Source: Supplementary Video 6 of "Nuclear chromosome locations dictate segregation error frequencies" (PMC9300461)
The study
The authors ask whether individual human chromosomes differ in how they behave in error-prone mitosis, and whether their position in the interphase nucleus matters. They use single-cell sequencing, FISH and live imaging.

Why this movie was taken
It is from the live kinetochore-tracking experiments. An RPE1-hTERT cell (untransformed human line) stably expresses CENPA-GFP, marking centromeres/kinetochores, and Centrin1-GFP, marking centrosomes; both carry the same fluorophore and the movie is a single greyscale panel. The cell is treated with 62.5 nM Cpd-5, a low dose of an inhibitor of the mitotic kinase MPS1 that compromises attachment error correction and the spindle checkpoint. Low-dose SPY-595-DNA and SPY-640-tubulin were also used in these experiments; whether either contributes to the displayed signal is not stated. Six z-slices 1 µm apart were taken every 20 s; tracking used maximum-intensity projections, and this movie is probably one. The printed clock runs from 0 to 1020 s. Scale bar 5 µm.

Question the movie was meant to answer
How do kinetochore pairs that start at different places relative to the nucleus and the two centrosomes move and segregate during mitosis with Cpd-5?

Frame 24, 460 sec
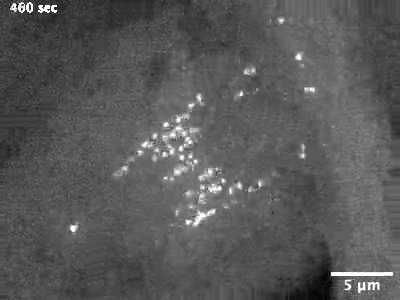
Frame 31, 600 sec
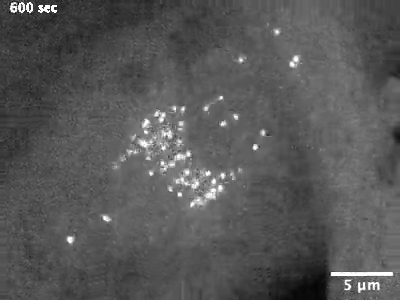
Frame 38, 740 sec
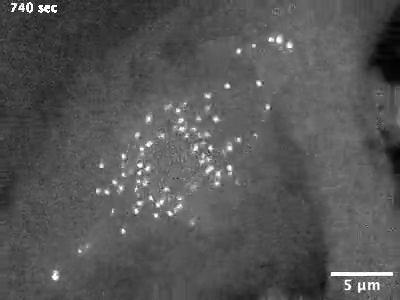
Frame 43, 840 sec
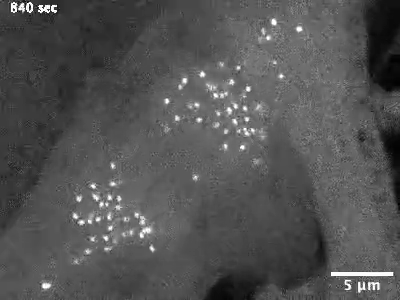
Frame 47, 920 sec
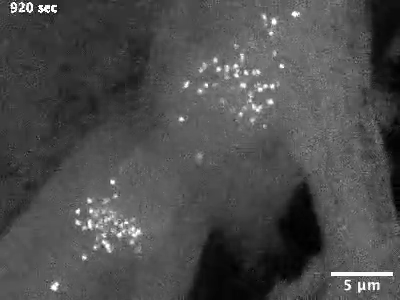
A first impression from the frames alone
The polar chromosome stops about 3 µm from its pole and keeps that distance through anaphase. Seen: the kinetochore signal that left the plate closes from about 6.5 µm to about 3.5 µm from the lone centrosome between 520 and 580–600 s. It then stays roughly 2.8–3.4 µm away until 840 s, although the pole itself moves outward by several µm over the same period. It resolves into a faint close doublet around anaphase onset. Over 740–840 s the main groups approach their own poles, but this chromosome gets no closer. Known: anaphase A normally shortens kinetochore fibres, while polar ejection forces hold arms away from poles. Inference: its sisters may be tied to one pole by a fibre of fixed length, or poleward pull and ejection may balance. Either way it does not join in anaphase A. The notes report that it stays but not the constant distance, which constrains the attachment better than position alone. Distances are by-eye estimates from a projection.

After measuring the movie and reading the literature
Stray chromosome holds off from its spindle pole
In one dividing human cell, a chromosome moved from near the equator to about 3 µm from one spindle pole and stayed near it through anaphase, its two copies parting but remaining on that side and drifting slightly away from the pole while an ordinary neighbour moved in.

What cannot be tested comes first: no z-stack or tubulin channel is shown, so true distances, attachment and force are untested. All that follows is one chromosome in one cell, and it was not seen in either of the two other movies opened.

A low dose of MPS1 inhibitor lets cells enter anaphase with chromosomes still misplaced. Here one kinetochore pair leaves the poleward edge of the forming plate at about 480 s and runs to the lower-left centrosome, from 9.0 to 3.7 µm in 100 s. It had not simply waited beside this pole; its earlier history cannot be traced safely.

It then stops short. From 580 to 840 s the projected distance is 2.99 ± 0.30 µm while the centrosome moves 5 µm across the image. 'Keeps that distance' is too strong: it shrinks to 2.63 µm at 700 s, then grows at about 0.2 µm/min to about 3.5 µm. In anaphase the pair opens along the spindle axis, the far sister receding to 4.6 µm, and both remain on one side. One ordinary kinetochore in the same frames closes by 1.6 µm/min at first, so the measurement can find an approach.

The simplest reading is a mono-oriented chromosome that had finished its poleward run early. It is already closer to the pole than the main group ever gets, and in one untreated cell leading kinetochores reach 2.4–3.6 µm. But that movie stops while they are still approaching, and its spindle is shorter, so 3 µm is not shown to be a normal end point. The steps follow the pole better than the mass overall, yet not clearly during anaphase alone. A fibre of strictly fixed length does not fit a distance that falls and then rises. Ejection force may contribute, but it is normally suspended in anaphase. The outward drift could also be chromosome gathering, pull on the far sister, or tilt, since both sisters dim at 740–800 s.

The source paper reports that polar and peripheral chromosomes mis-segregate under this drug. Fig. 3g appears to show this cell at 780 s with the chromosome visible but unmarked, and Extended Data Fig. 6j marks a comparable pair. Neither plots distance. A review already describes chromosomes that stay at the pole through anaphase and mis-segregate. What is left is one distance trace, with a weak detail in the recession and axial splitting. 3D tracks with tubulin in several cells would settle it.

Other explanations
1. Balance of poleward pull and polar ejection (about 15%). For: the approach slows and stops short of the pole. Against: ejection is normally suspended in anaphase (PMC9302971) and no inward step follows; instead the distance rises. Not testable here.
2. Merotelic, or far sister pulled by the other half-spindle (about 15%). For: axial sister separation and far-sister recession of 0.44 µm/min. Against: it recedes only about 1.5 µm and never leaves its half.
3. Late chromatin clustering (about 5% as the whole cause, likely a contributor after 800 s): the daughter mass closes in (median 8.2→6.1 µm). Does not explain the stop before anaphase.
4. Projection or focus effect (about 10% for the standoff, about 35% for the 0.8 µm recession). For: dimming at 740–800 s. Not testable without z.
5. Centriolar or cytoplasmic spot: rejected, since it leaves the kinetochore group at 8–9 µm and becomes a pair.

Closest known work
Nearest: PMC9101661 (passages opened), review: a polar chromosome can stay unaligned through anaphase and mis-segregate while still at the pole; which attachment exists there is described as unclear. Same: outcome and candidate attachments. Left as new: one distance trace, with axial sister splitting and slow recession, in a chromosome that came from near the equator.
PMC12540835 (passages opened): distance of polar kinetochores to the nearest pole in RPE1 with the same two labels. Differs: prometaphase under CENP-E manipulation.
PMC9302971 (passages opened): failure to inactivate KIF22 opposes anaphase segregation; centromere–pole distances in anaphase. Differs: HeLa mutants, whole masses.
PMC5372008 (passages opened): anaphase A review. Differs: no stray chromosomes in the passages read.
PMC4742958 (passages opened): Kid/NuSAP, centromere movement in monopolar spindles. Differs: not anaphase.
PMC9300461 (source, read in part): same event class, different quantity.

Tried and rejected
Repeated frames as the cause of constancy: none. Spot is centriolar: rejected. Constant distance: rejected, slopes change sign near 700 s. 'Other chromosomes of this cell get closer to the pole': not so, none of the main group does. '3 µm is the normal anaphase floor', which I first favoured: not established, because the untreated movie ends while kinetochores still approach. Back-tracing to nuclear envelope breakdown: ambiguous before about 480 s. Standoff at the opposite pole: peaks listed but centrosome identity is ambiguous, so not counted. Main-mass step at frame 38 reflects a changed measuring region.

